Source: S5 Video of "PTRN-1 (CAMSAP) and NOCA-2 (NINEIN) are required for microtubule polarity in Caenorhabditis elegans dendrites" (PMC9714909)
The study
The authors image the PVD sensory neuron in living, anaesthetised C. elegans and ask how dendrites set up their microtubule orientation. They examine two proteins, PTRN-1 (CAMSAP, which binds microtubule minus-ends) and NOCA-2 (related to mammalian NINEIN). Earlier work had shown that vesicles carrying RAB-11 act as microtubule organising centres in the developing anterior PVD dendrite.

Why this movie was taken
It belongs to the description of where NOCA-2 is found. It shows a growing anterior PVD dendrite in an animal with no mutant background stated. Green is NOCA-2 tagged with GFP at its own gene, so other tissues may also show signal; magenta is RAB-11 expressed in PVD (mKate2::RAB-11 in the text; the video caption says GFP::RAB-11, probably a slip). Where both overlap, the merge looks white. The paper notes that gut granules are autofluorescent. Single merged panel, spinning-disk confocal; the clock is min:sec, 61 frames from 00:00 to 02:00, so about 2 s apart. No scale bar; the orientation of the dendrite is not stated.

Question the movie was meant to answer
Where are NOCA-2 and RAB-11 relative to each other in the growing dendrite, and how does each signal behave over time?

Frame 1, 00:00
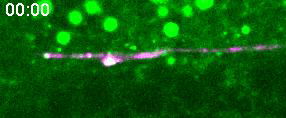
A sensory neuron, PVD, is extending its anterior dendrite. The process ends within the field, on the side with a small bright spot at its end, and leaves the field on the other, so the free end is probably the growing tip and the other side probably leads to the cell body. Dendritic microtubules need not start from a centrosome. Earlier work in this neuron showed that RAB-11 vesicles, gathered behind the tip, act as a mobile organising centre: it sends short-lived plus-end-out microtubules toward the tip and minus-end-out ones toward the soma, and it advances as the dendrite grows [PMC7375809]. NOCA-2, a NINEIN relative, could help anchor or build microtubules there. The movie tests whether NOCA-2 resides on these vesicles and moves with them.

At the start, NOCA-2 and RAB-11 coincide most strongly in a compact mass a short way behind the presumed tip, bulging from the shaft, which is probably the organising cluster; saturation hides any finer arrangement inside it. They also overlap in the end spot and in a small shaft spot, with a fainter double-labelled spot just tipward of it. Elongated RAB-11 patches toward the presumed soma carry little visible NOCA-2, so not every RAB-11 compartment is equally loaded. The large round bodies outside the dendrite are probably autofluorescent gut granules. Microtubules are unlabelled, and one frame cannot show growth.

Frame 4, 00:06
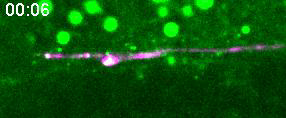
The organising cluster holds its place in the dendrite while its contents rearrange. Over six seconds the bulging mass becomes rounder and loses the taper pointing toward the presumed soma, and RAB-11 signal now borders a core where NOCA-2 and RAB-11 overlap. This fits vesicles jostling within a cluster held together by tethers or opposing motors, although a slight focus change could also alter its outline. NOCA-2 stays with the cluster throughout, as expected if it is bound there rather than passing through.

The end spot does not advance. The small double-labelled shaft spot shifts slightly tipward in the last step, too little to call transport. On the thin shaft toward the presumed soma, a small RAB-11 punctum fades, having moved, merged or left focus. The long patch beside the cluster is paler than those farther back, but it also holds more RAB-11 and lies where the surrounding GFP signal is brighter, so its paleness is not evidence that it carries more NOCA-2.

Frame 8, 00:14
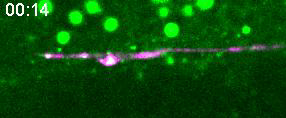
The organising cluster stays in place while the vesicles inside it keep shifting. Its tipward edge draws out into a RAB-11-rich corner by 00:10, pulls back at 00:12 and reaches out again by 00:14, while the brightest NOCA-2/RAB-11 overlap, earlier on the tipward side, ends up nearer the middle. Such back-and-forth is what opposing motors pulling on a tethered group would probably produce, although part of the outline change could be focus. NOCA-2 remains concentrated in the core, while the edges look richer in RAB-11, so loading within the cluster may be uneven.

On the shaft between cluster and end spot, two double-labelled spots come together: the brighter one steps tipward between 00:08 and 00:10 and meets the fainter one ahead of it, leaving a single spot that pauses, then slips slightly back. They may have merged or may only lie too close to resolve. The end spot stays still, so local movement in the dendrite is likelier than drift of the animal. NOCA-2 and RAB-11 shift together, supporting a shared carrier, but this is a short jump rather than sustained transport. The dendrite itself shows no measurable extension.

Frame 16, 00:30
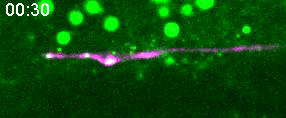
The organising cluster sends RAB-11 membrane toward the presumed tip while its NOCA-2-rich core stays put. A RAB-11 thread emerges from the cluster's tipward edge at 00:16, lengthens by 00:20 and joins the small double-labelled shaft spot by 00:22; unlike the earlier brief reaches of this edge, the bridge persists and thickens through 00:30. RAB-11 also appears beyond the shaft spot from 00:20 and, by 00:28, extends almost to the end spot.

The bridge could be a file of vesicles or a drawn-out membrane tubule. Kinesin-1, implicated in tipward movement of this organising centre in earlier work, is a plausible motor. The bridge carries little visible NOCA-2, so NOCA-2 probably marks a subset of RAB-11 membrane or is held more firmly in the core.

The shaft spot ends slightly closer to the cluster, so its earlier tipward step was not the start of a run. The end spot does not advance.

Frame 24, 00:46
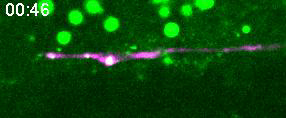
RAB-11 membrane keeps redistributing along the dendrite, while the NOCA-2-rich core of the organising cluster stays in place. The bridge to the double-labelled shaft spot narrows almost to a break beside the cluster around 00:36–00:38, then fills in again. That favours a file of vesicles over one continuous tubule, although a tubule could also thin.

At 00:34 RAB-11 briefly fills the stretch from the shaft spot to the tip-side patch, with one bead showing some NOCA-2. The stretch clears by 00:36, just as the patch brightens; its RAB-11 then stays roughly a tenth above its earlier level, so a small delivery toward the tip is likely. The patch closes up with the end spot, and by 00:46 RAB-11 surrounds a smaller overlapping centre, which has shifted slightly toward the cluster. The dendrite does not extend.

On the thin shaft, a RAB-11 concentration appears to run tipward between 00:36 and 00:40, then slows near the somaward end of the long patch without visibly merging. Its identity between frames is tentative. It carries little visible NOCA-2, again suggesting that RAB-11 membrane can move without much NOCA-2 aboard. Farther toward the presumed soma, two RAB-11 patches close up into one by about 00:40, mainly as the nearer one shifts somaward, so traffic runs both ways here too.

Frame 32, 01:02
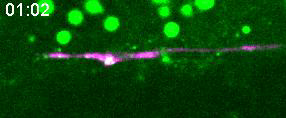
The dendrite draws double-labelled material back from its presumed tip, while the organising cluster's core stays in place. The overlap of NOCA-2 and RAB-11 within the end patch shifts somaward, mostly from about 00:52 to 01:00, by about the width of the cluster's core; it weakens after 00:54, then slips slightly back by 01:02. The surrounding RAB-11 lengthens toward the cluster. If plus-end-out microtubules fill this stretch, as earlier work indicates, dynein could pull the vesicles somaward; several vesicles exchanging places would look similar.

This is the clearest displacement yet of the two proteins together, so NOCA-2 is probably not confined to the core. From 00:56 a faint GFP spot with little RAB-11 is visible near the original end of the label. It could be NOCA-2 left at the tip or signal from neighbouring tissue. The RAB-11 end recedes, but without a membrane marker this cannot be called retraction; likewise, a stationary end spot earlier did not strictly exclude extension.

RAB-11 fills in the bridge more evenly, and the double-labelled shaft spot stays put but stands out less by 01:02. On the thin shaft, the tipward-moving RAB-11 concentration reaches the somaward end of the long patch around 00:50 and then can no longer be told apart from it, so the patch probably receives membrane from the soma side.

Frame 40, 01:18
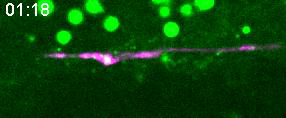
The dendrite now moves RAB-11 membrane out of the tip-side patch toward the organising cluster, and some of it carries NOCA-2. At 01:04 a small piece separates from the patch's somaward edge; at 01:06 it lies farther along the shaft with NOCA-2 about as strong as in the shaft spot, and by 01:08 a trace of it nears the cluster's tipward bridge while more RAB-11 trails behind as a streak. By then the patch has lost about a quarter of the RAB-11 it held at 01:00. At 01:14 the streak has left the patch and RAB-11 instead extends from the bridge, and by 01:16 the stretch between is nearly empty. Arrival in the bridge is therefore likely, though a separate reach of the bridge could look the same at 01:14. Dynein on plus-end-out microtubules would suit this direction.

The bridge thickens by 01:18, and from 01:12 spots of NOCA-2/RAB-11 overlap show inside it, close to the core. The core is no longer quite still: its midpoint shifts tipward by about a fifth of its length, beyond the small movement of the gut granules, mainly because its somaward side draws in. That is too little to call an advance. Faint label persists at the presumed tip, so the recession of RAB-11 there is not shown to be retraction.

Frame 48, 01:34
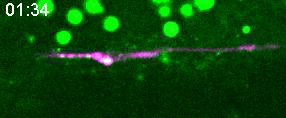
The double-labelled shaft spot, which has sat at the tipward end of the cluster's bridge since the bridge formed, now leaves toward the presumed tip. It is still near its old place at 01:22, moves tipward from about 01:24 and by 01:28 has a thinned stretch behind it. By 01:32–01:34 it gives way to a row of beads across the previously nearly empty stretch. NOCA-2 and RAB-11 travel together at first, supporting a shared carrier. In the row, the overlap is strongest in the two end beads, one near the tip-side patch and one beside the cluster, while the beads between are richer in RAB-11. Such beading favours a file of vesicles over one smooth tubule, though a tubule can also bead. The tip-side patch spreads and pales from 01:20 to 01:24, so the tipward beads may come partly from there. A kinesin on plus-end-out microtubules could drive the outward movement.

At the same time the cluster loses its tail on the soma side: RAB-11 there falls by nearly half between 01:20 and 01:24, much faster than fading of the label, and stays low. The tail was probably drawn into the cluster, though dispersal is possible. The double-labelled core shifts only slightly tipward. In earlier work this organising centre moved toward the tip by cycles of dispersal and regrouping driven by kinesin-1 and dynein [PMC7375809]; outward release with a drawn-in rear resembles the start of such a cycle, but no full advance is seen.

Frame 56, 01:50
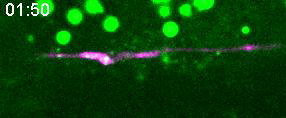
The organising cluster recaptures RAB-11 membrane from the tip side, showing that its exchange with the distal dendrite runs both ways within seconds. The beaded row breaks up by 01:36, leaving a short RAB-11 body beside a double-labelled spot and a nearly empty gap before the cluster. By 01:40 that body has probably moved somaward, away from the spot; it meets the cluster's tipward arm at 01:42 and is indistinguishable from it by 01:44. The arm then draws in more slowly, becoming short and thick by 01:50, and its outer part gains RAB-11 as the stretch beyond it empties. This strengthens the 01:18 suggestion that returning membrane reaches the cluster, although contact need not mean membrane fusion. Dynein on plus-end-out microtubules would again explain the direction.

The returning body carries some NOCA-2, but less for its RAB-11 than the spot left behind. That spot stays near its place and loses RAB-11 while its NOCA-2 hardly changes, so the two proteins do not leave together here. NOCA-2 thus still looks unevenly shared among RAB-11 carriers. The double-labelled core does not clearly advance, and the presumed tip shows no clear extension.

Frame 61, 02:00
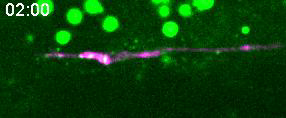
The organising cluster ends the movie still at the bend in the dendrite, but lopsided toward the presumed tip. Its double-labelled core has lost its somaward side, so its midpoint lies tipward of the starting position by less than half its original length, while the core's tipward edge has hardly advanced. RAB-11 now lies mainly in the short, thick arm and the core. An overlap of NOCA-2 and RAB-11 appears at the arm's tipward end by 01:54 and is clearest at 01:56. By 02:00 overlap is also stronger farther inside the arm. NOCA-2-bearing vesicles probably shuffle outward from the core or arrive with the returned membrane; no single carrier can be followed.

Near the presumed tip, the double-labelled spot only jitters, and a fainter one becomes more distinct beyond it by 01:58, about where the label ended at the start, so there is no clear extension. Far toward the presumed soma, the RAB-11 body stays in place.

Over two minutes, then, NOCA-2 stays concentrated with RAB-11 in a persistent core and also appears on some mobile RAB-11 membrane, but unequally. This fits a role at the organising centre; without labelled microtubules, nucleation or anchoring is not shown.

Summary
The growing PVD dendrite keeps a cluster of RAB-11 vesicles behind its presumed tip. Earlier work showed that such clusters seed microtubules and move forward as the dendrite grows, by kinesin-1-driven dispersal and dynein-driven regrouping [PMC7375809]. NOCA-2 and RAB-11 overlap in the cluster's core throughout, while its edges exchange membrane. RAB-11 bridges from the cluster to a double-labelled shaft spot by 00:22. Double-labelled material in the tip-side patch shifts somaward around 00:52–01:00, and more leaves the patch from 01:04, probably reaching the bridge by 01:14. From about 01:24 the double-labelled shaft spot runs tipward and gives way to a beaded row by 01:34, as the cluster loses its RAB-11 tail on the soma side. A RAB-11 body returns to the cluster's arm at 01:42, and the arm is short and thick by 01:50, with NOCA-2 overlap inside it by 02:00. The core's midpoint ends tipward by less than half its length, mainly because its somaward side is lost. Kinesin and dynein probably drive the opposite movements. The dendrite shows no clear extension, so the movie catches the cluster exchanging material and shifting its weight tipward rather than making a clear advance.

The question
The movie answers this partly. NOCA-2 and RAB-11 overlap most strongly in the cluster core at every stage (00:00, 00:14, 01:02, 01:34, 02:00), and also in spots toward the tip. The core persists, while RAB-11 at its edges extends, breaks up and returns within seconds. NOCA-2 accompanies some moving membrane (00:52–01:00, 01:06, 01:24–01:34) but is scarce in the bridge when it forms (00:16–00:30), on a RAB-11 concentration running tipward on the thin shaft (00:36–00:50) and in the patches toward the soma. One spot near the tip loses RAB-11 while keeping its NOCA-2 (01:40–01:50). Saturation, the merged display and bleaching of both labels prevent measuring the overlap precisely, and resolution cannot show whether both sit on one vesicle. The movie does not show cluster advance with growth, or whether NOCA-2 acts on microtubules.

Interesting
RAB-11 membrane carries unequal NOCA-2, richest in the core. NOCA-2 might mark the vesicles able to organise microtubules, with other RAB-11 membrane being ordinary recycling traffic. I am fairly confident of the inequality, less of its meaning. Separate channels with EBP-2 comets would show whether microtubules start preferentially at double-labelled sites.

The core persists while membrane comes and goes, so something may tether it, perhaps its own microtubules or balanced motors. Persistence is clear, but molecular turnover is unknown. Photobleaching NOCA-2 and RAB-11 in the core would measure exchange; removing NOCA-2 or impairing dynein would test the tether.

A long RAB-11 patch persists somaward of the cluster with little visible NOCA-2, and a RAB-11 concentration from the soma side reaches it around 00:50. It could be a reserve endosome pool, a lagging part of the cluster, or membrane stalled in a wider stretch of dendrite. Its persistence is clear, its identity a guess. Photoconverting it and adding a membrane marker would show whether it feeds the cluster.

